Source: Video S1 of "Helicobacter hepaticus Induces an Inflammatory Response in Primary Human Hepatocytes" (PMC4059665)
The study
The authors set up a culture model in which primary human hepatocytes, isolated from surgical liver specimens and kept in a collagen sandwich, are infected with the bacterium Helicobacter hepaticus (strain ATCC 51449), and test how the liver cells respond.

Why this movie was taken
It is part of the basic description of the co-culture, filmed 6 h after adding 100 bacteria per hepatocyte; other movies show later days. Live two-photon time-lapse, laser at 800 nm. DAPI (white) stains both the hepatocyte nuclei and the bacteria. Red dots are software marks at the starting positions of individual bacteria; red lines are their tracks. ICAM-1 staining is described only for the later days; the paper does not say what the larger orange-red patches are. Single panel, field 150×150 µm, 2–4 Z-slices over 12–40 µm. Scale bar 20 µm. The printed clock runs from 0:00:00 to 0:03:05 (about 3 min, roughly 6 s per frame).

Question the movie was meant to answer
What are the bacteria doing around the hepatocytes at this time of co-culture, and do they move?

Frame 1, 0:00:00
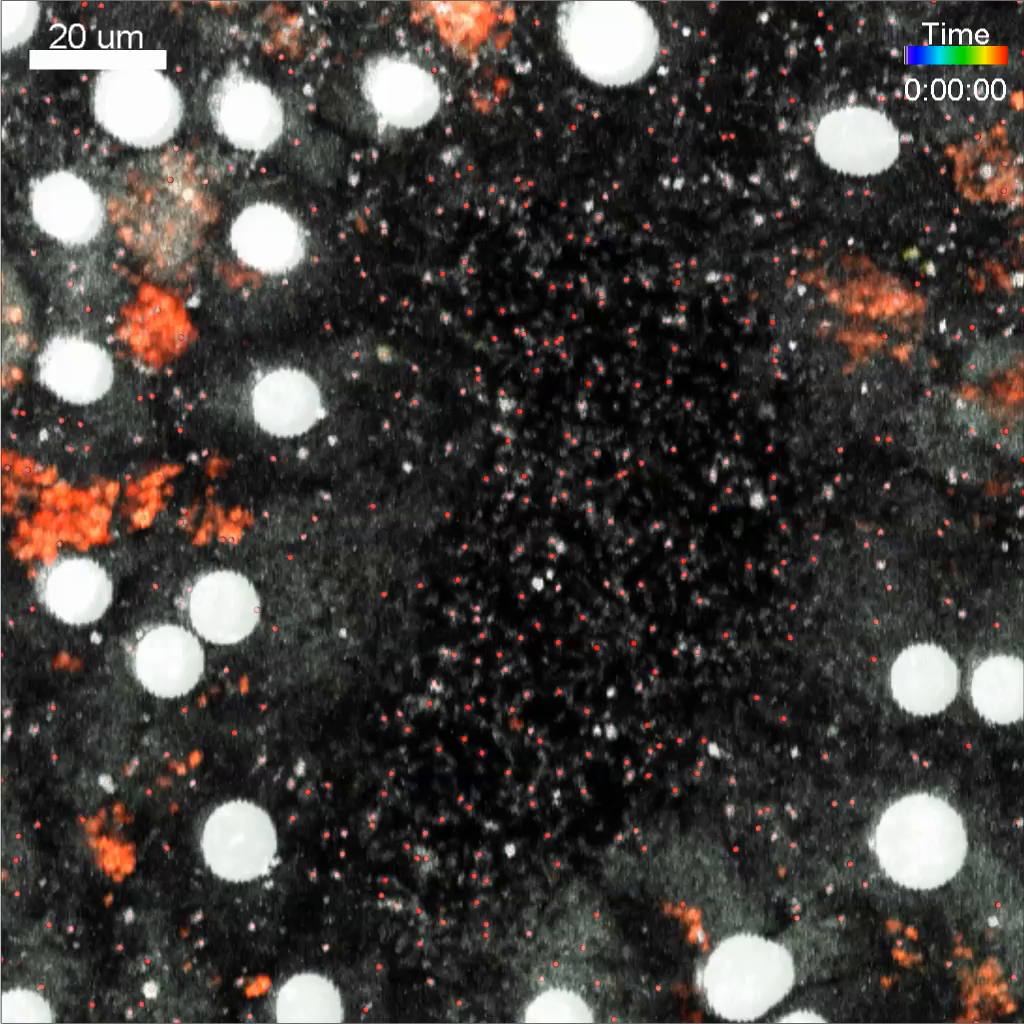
Primary human hepatocytes, held between collagen layers that help them keep their polarity and liver-like functions, are sharing their medium with *Helicobacter hepaticus*. In mice this curved, flagellated bacterium colonises the gut and can reach the bile canaliculi of the liver; its flagella drive swimming through viscous fluids such as mucus. The experiment asks whether, six hours after exposure, the bacteria swim freely, drift, or settle on the human cells.

The hepatocytes look structurally intact: DAPI fills smooth, round nuclei about 10–14 µm across, without obvious condensation or fragmentation. Close nuclear pairs probably mark binucleate cells, and the larger nuclei may be polyploid, both common in human liver. Faint cytoplasm surrounds the nuclei, perhaps visible through NAD(P)H autofluorescence. The granular orange-red patches beside some nuclei could be autofluorescent lipofuscin, but they are unidentified.

The hepatocytes leave a nucleus-free region between them, probably a gap in the layer, where DAPI-positive specks of bacterial size are densest. Fewer specks overlie the cells, so many bacteria seem to occupy the space between hepatocytes. Some specks could be debris, and the combined Z-slices cannot separate bacteria above a cell from those inside it. The marks give starting positions only; motility is still untested.

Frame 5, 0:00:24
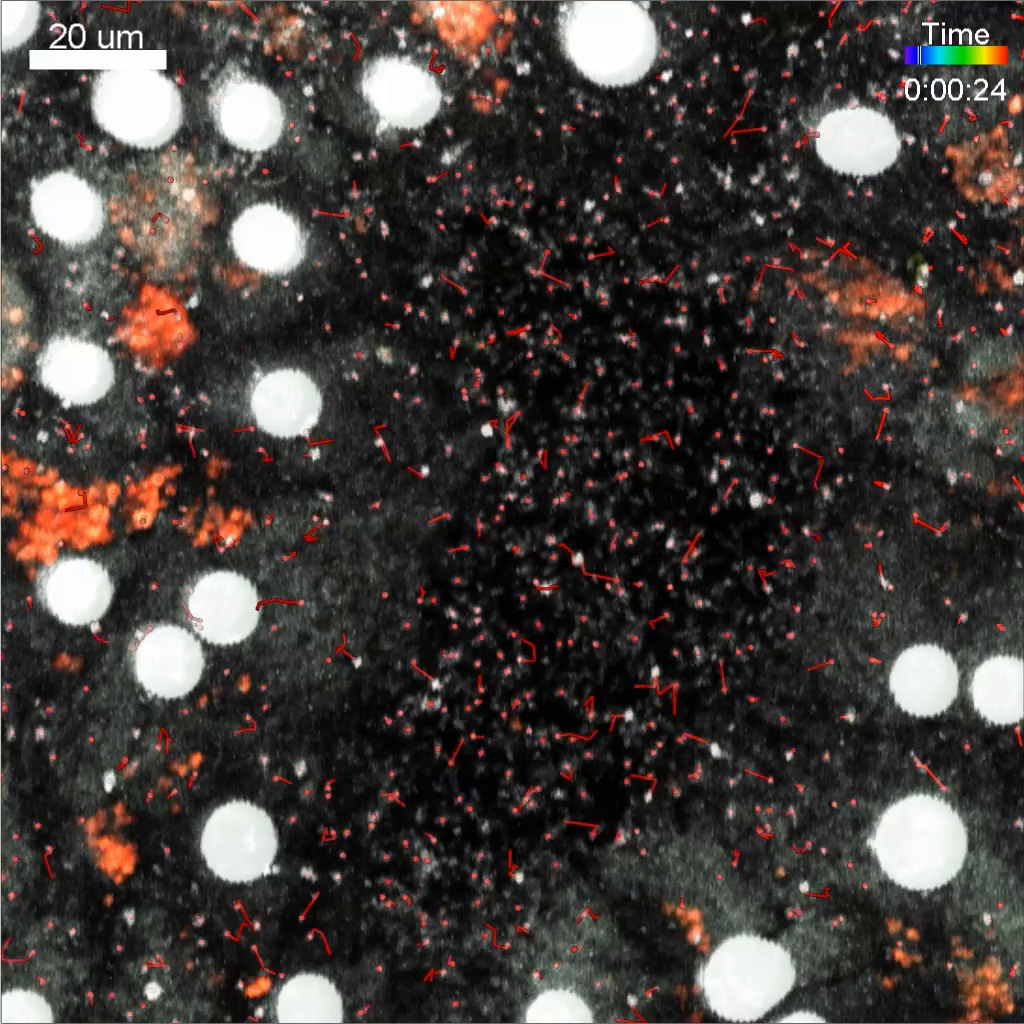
At least some of the bacteria-sized bodies are mobile, and they wander rather than travel together. Over 24 s many tracks grow into short, often kinked paths, mostly 1.5-4 µm per 6 s step. Neighbouring tracks point in different directions while the hepatocyte nuclei stay put, which argues against bulk flow or stage drift. Mobile specks occur both in the gap between hepatocytes and over or beside the cells.

The movers are a minority. About 60% of the discrete specks are still within 0.6 µm of the same spot 24 s later, much the same in the gap and over the cells. A free micrometre-sized body in watery medium would diffuse a few micrometres in 6 s, so the still ones are probably attached, caught in collagen, or debris stuck in place.

That same estimate means the mobile bodies are not yet proof of flagellar swimming: diffusion alone would give steps of this size. Gastric helicobacters in broth swim at about 17-39 µm/s on average (PMC10058440), so fast swimmers could leave the thin imaged volume or be linked to the wrong neighbour between frames. The hepatocytes show no visible response, as expected over seconds.

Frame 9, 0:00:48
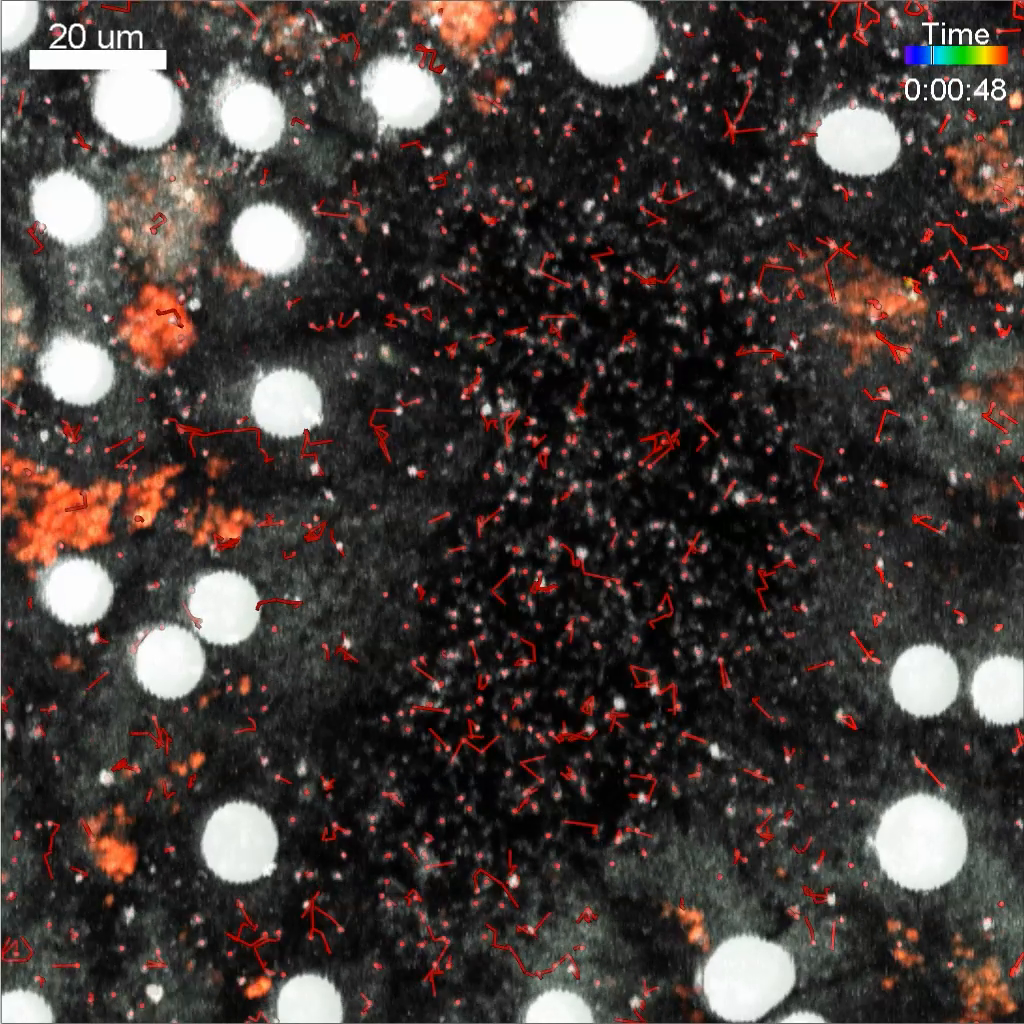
The mobile bacteria-sized bodies are milling about locally, with little net travel. Several paths that were simple kinks at 24 s have folded back into tangles only about 4-6 µm across, in the gap and beside the hepatocytes. Steady swimming would carry a bacterium away, so these bodies are more likely diffusing, repeatedly reversing, or held loosely by collagen, mucus-like material or a cell surface.

The longest path, about 13 µm past a hepatocyte nucleus, is not one bacterium's run. One body advances roughly 6 µm along the cell between 0:24 and 0:42, about 0.3 µm/s, and its track then meets the start of a track that a second body had already drawn. The first body's advance could be a slow or hindered swim, but diffusion over 18 s would also cover it.

Other paths have not lengthened since 24 s while new ones have started nearby, as expected if bodies move in and out of the thin imaged volume. In the crowded gap, neighbours lie only a few micrometres apart, so mistaken links could also create zigzags. Several larger bright bodies merely jiggle in place, probably clumps or attached bacteria. The hepatocyte nuclei keep their shape and position, so the cells themselves are not driving this motion.

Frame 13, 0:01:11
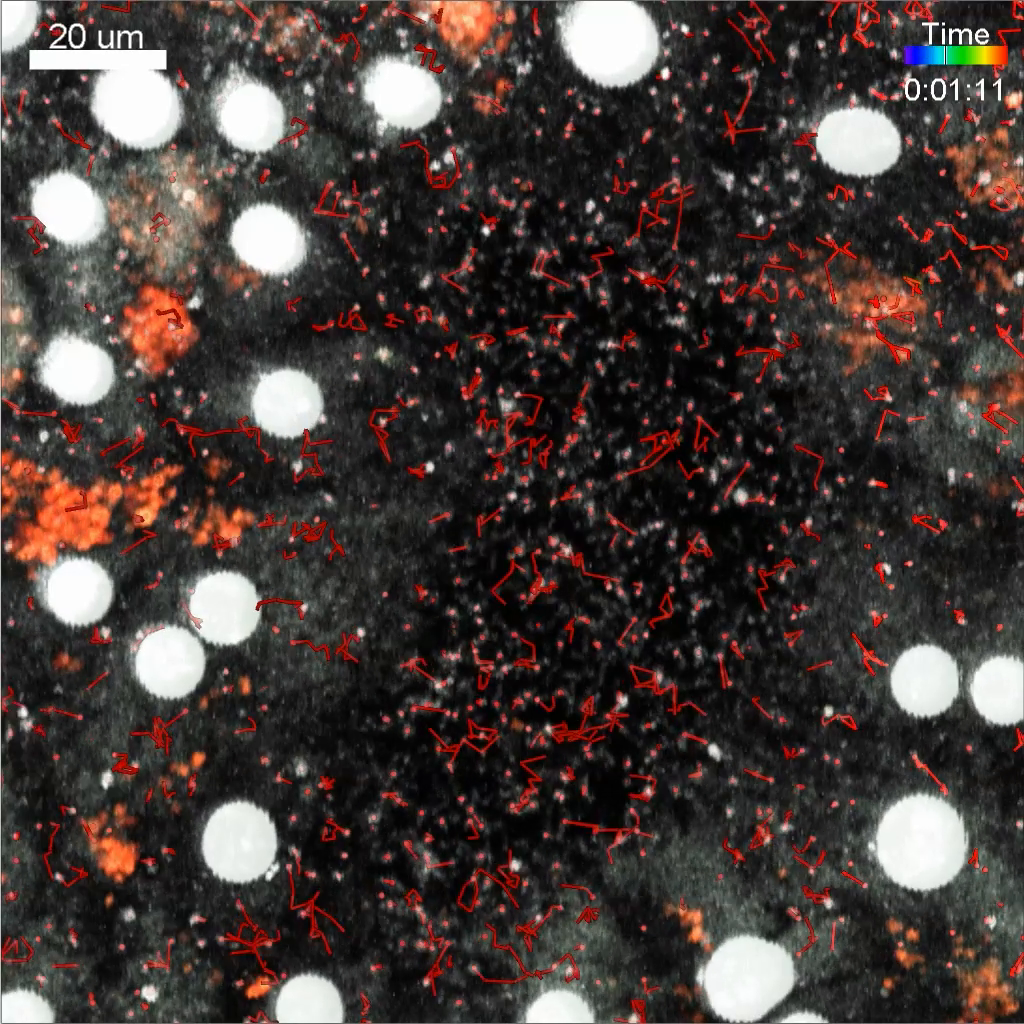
The mobile bacteria-sized bodies keep exploring small neighbourhoods, with no shared heading toward or away from the hepatocytes. New kinked paths, mostly under 10 µm across, appear both in the gap and beside the nuclei, while many older paths stay on display without growing. The denser web is largely an accumulated record, not evidence that the bacteria have become more active: the number of new steps per frame has stayed about level.

The joined 13 µm path beside a hepatocyte nucleus has barely lengthened in 23 s, so neither body visibly carries its course onward there; they may have stopped, left the imaged depth or been lost by tracking. Near the lower edge of the gap, one path lengthens to about 12 µm, but a second marked body lies along it, which suggests that two tracks may meet here too.

Several bright bodies still jiggle within a micrometre or two, probably tethered bacteria or clumps. Diffusion or short, interrupted swimming could explain the rest. The hepatocyte nuclei remain unchanged, and bacteria do not visibly build up around them.

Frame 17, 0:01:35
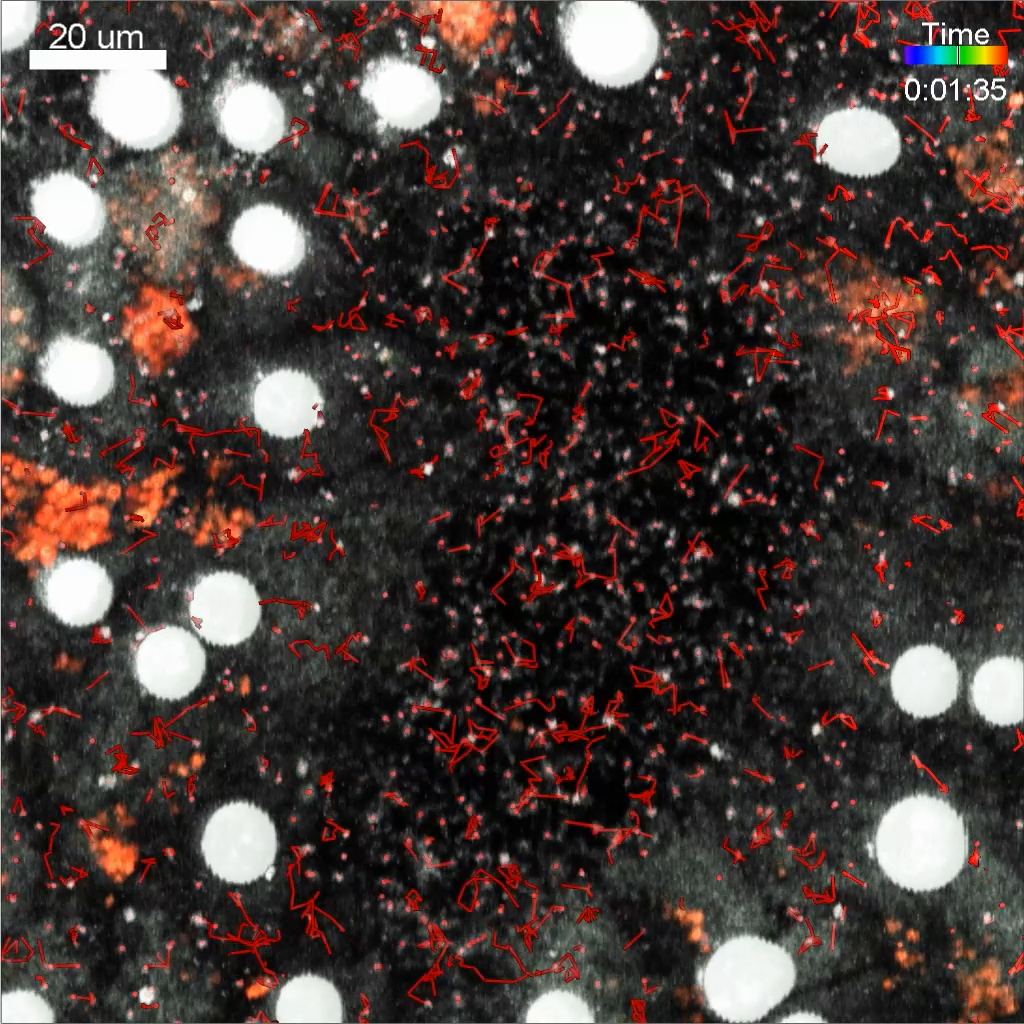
The bacteria-sized bodies still behave as a mixed population: some are held almost in place, while others change neighbourhood in short moves. In the gap between hepatocytes, a bright body at the cell-side border keeps returning to within about 2 µm, as expected for a tethered bacterium or clump. Deeper in the gap, a new path runs about 8 µm in one direction and then joins another segment. A visible bright body moves along it, covering about 5 µm in the 12 s up to 1:35 while keeping its heading, so that part is real travel and not a tracking slip. At roughly 0.4 µm/s it could be a brief, slow swim, but free diffusion over 12 s would look similar.

The web near the lower edge of the gap also widens, but the several marked bodies along it favour adjoining tracks over one long run. Paths thicken over a granular patch across the gap too; some could follow granules inside a hepatocyte rather than bacteria.

The hepatocyte nuclei stay smooth and fixed, with no visible bacterial accumulation around them. Local motion is clear; sustained swimming is not.

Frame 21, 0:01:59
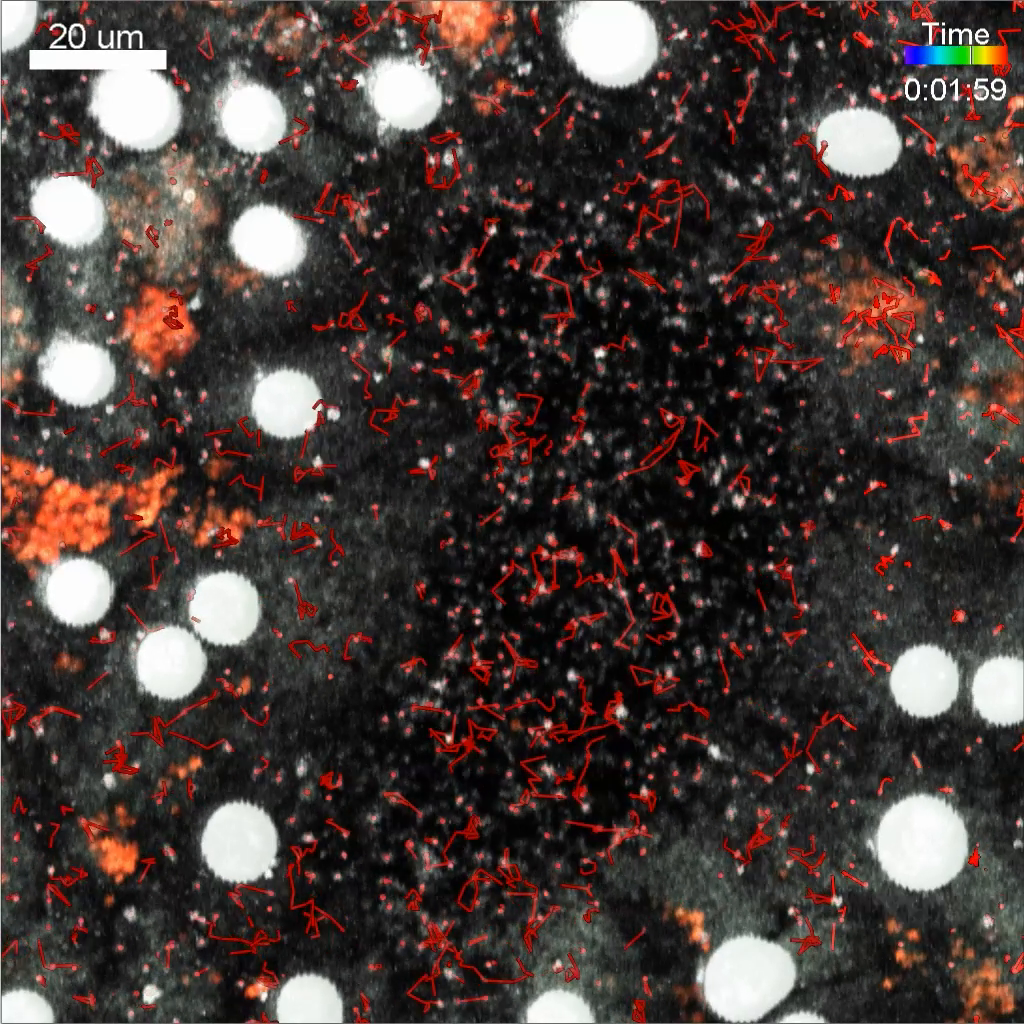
At least one compact bright body breaks free of local confinement. On the hepatocyte side of the gap it holds its place until about 1:41, shifts roughly 6 µm by 1:53, then is still near its new spot at 1:59. A bright body about 15 µm away barely moves throughout, so drift cannot explain the shift. Release from a tether followed by a short swim or by diffusion would fit, and a clump being nudged by motile bacteria is also possible. A second body, close to a hepatocyte nucleus, is held until 1:41, jumps about 5 µm in one 6 s step and comes roughly halfway back in the next, a there-and-back move that looks more like diffusion or loose tethering than a run.

Deeper in the gap, a path gains one step of about 7 µm in 6 s and then stops lengthening, which is either a brief run or a mistaken link.

Each line now disappears about 90 s after it was drawn, so early paths are being erased; the joined 13 µm one beside a hepatocyte nucleus is reduced to pieces. Since the web remains about as dense, new moves are replacing old ones at a steady rate, and local motion continues rather than fades. The hepatocyte nuclei stay smooth and fixed, with no bacterial build-up around them.

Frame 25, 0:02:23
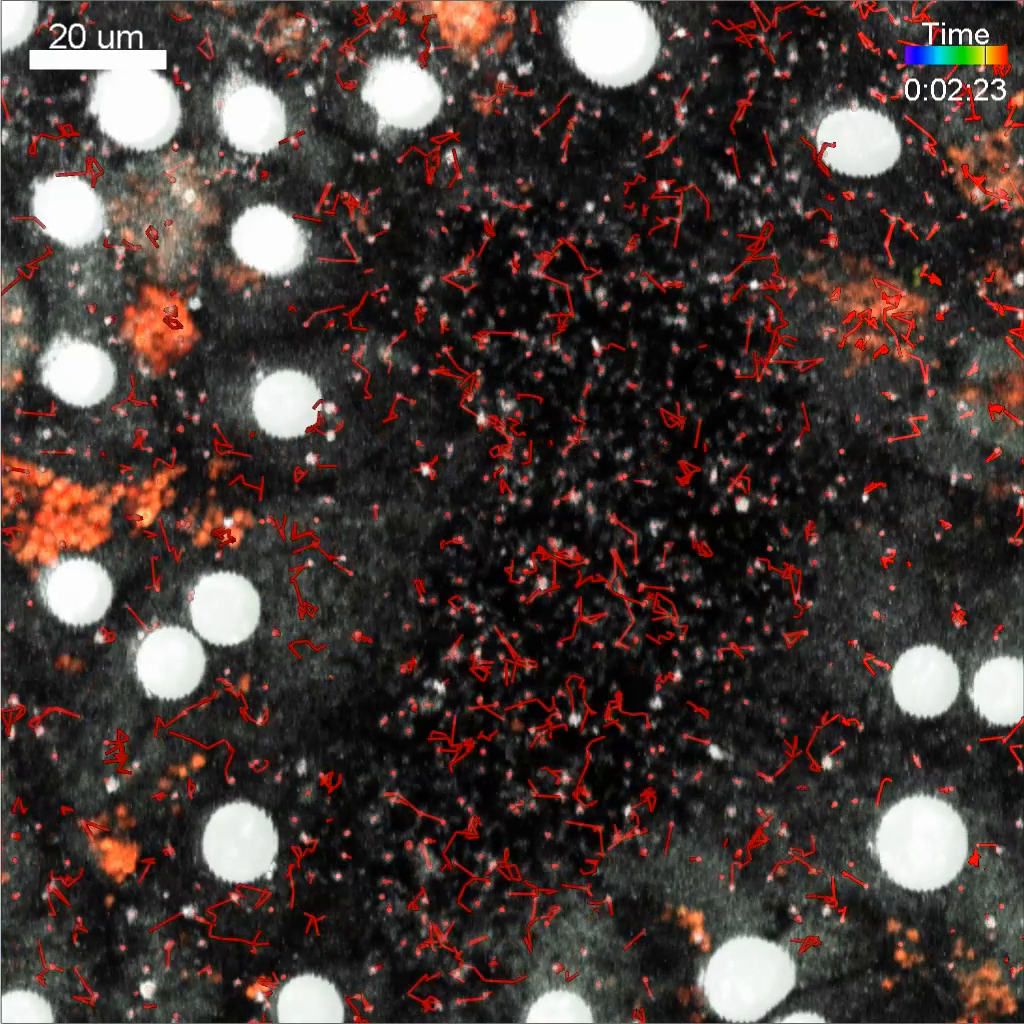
Between the tethered and the wandering bodies there is now an intermediate behaviour: slow travel that keeps its heading. In the lower part of the gap, two bright DAPI-positive bodies each move about 5-6 µm over 24 s, mostly in steps of 1-3 µm, at roughly right angles to each other. A third, about 10 µm away, stays within a micrometre, so flow through the gap is unlikely to carry them.

The average, about 0.25 µm/s, is far below the swimming speeds reported for flagellated helicobacters. Diffusion could cover this distance, and among so many bodies a few would hold a heading by chance. Weak or hindered swimming, or clumps pushed by motile bacteria, remain possible.

Other bright bodies, including the one at the hepatocyte-side border, still only jiggle, probably because they are attached. The hepatocyte nuclei are unchanged, and bacteria still show no build-up around them.

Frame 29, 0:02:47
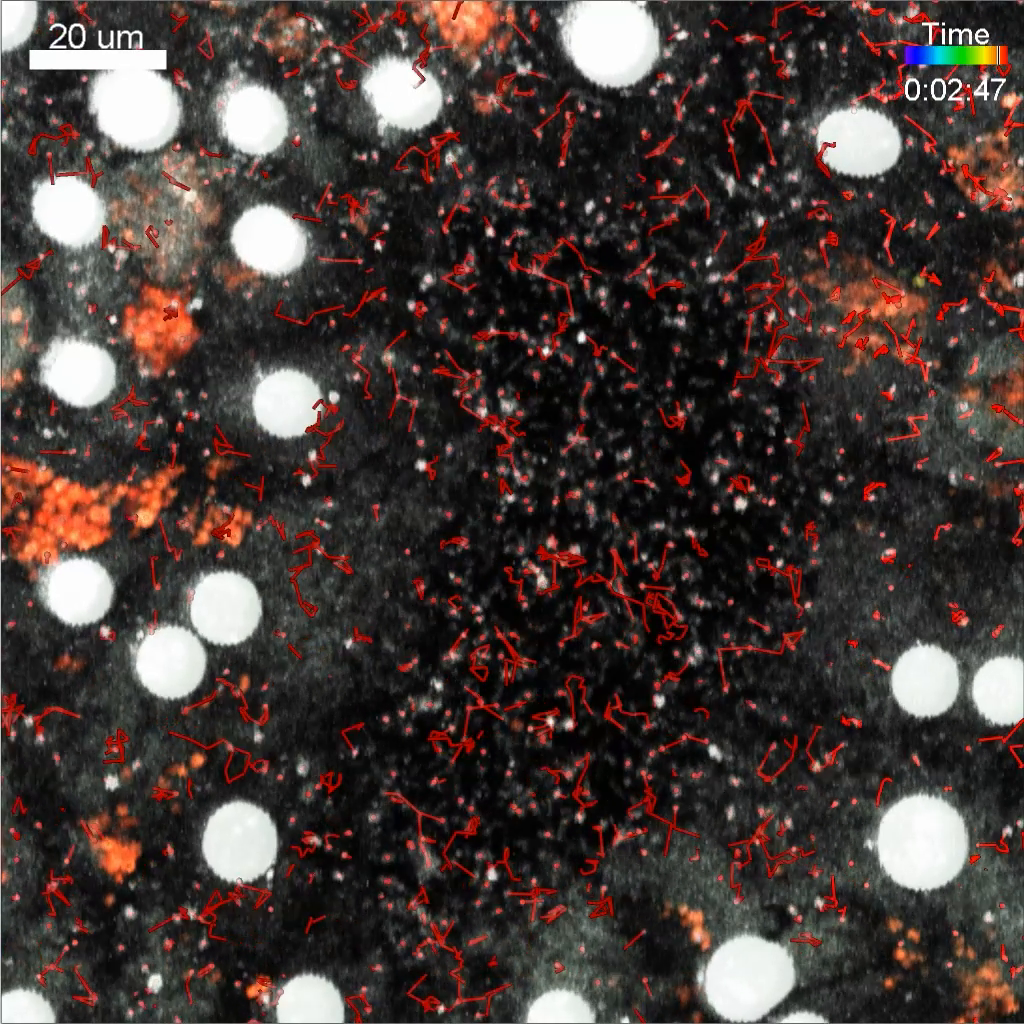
The bacteria-sized bodies still move locally, and the slow, heading-keeping travel seen just before does not last. Bright bodies in the lower part of the gap, probably including the two travellers, now shift back and forth within about 2 µm, while their neighbour roughly 10 µm away stays in place. That weakens steady swimming and fits chance runs within diffusion, brief movement followed by capture, or clumps being jostled. The bright body at the hepatocyte-side border also remains confined, so it is probably tethered.

The straightest path, near the opposite cell margin, looks like a run but is probably stitched together from several bodies. Its 9 µm stretch grows in separate steps of about 4.5 µm, and marked bodies stay at its start and its midpoint after the path has moved on. The sharp turn is added at the starting end, reaching a spot where another marked body had already been sitting, so it is best read as a false link between neighbours.

Another path moves onto the outline of a hepatocyte nucleus by 2:35 and continues across it. The combined Z-slices would show this if a bacterium passed above or below the nucleus, and the bright nucleus hides the body itself, so it is not evidence of entry.

The hepatocyte nuclei remain smooth and fixed, and no bacterial build-up forms around them.

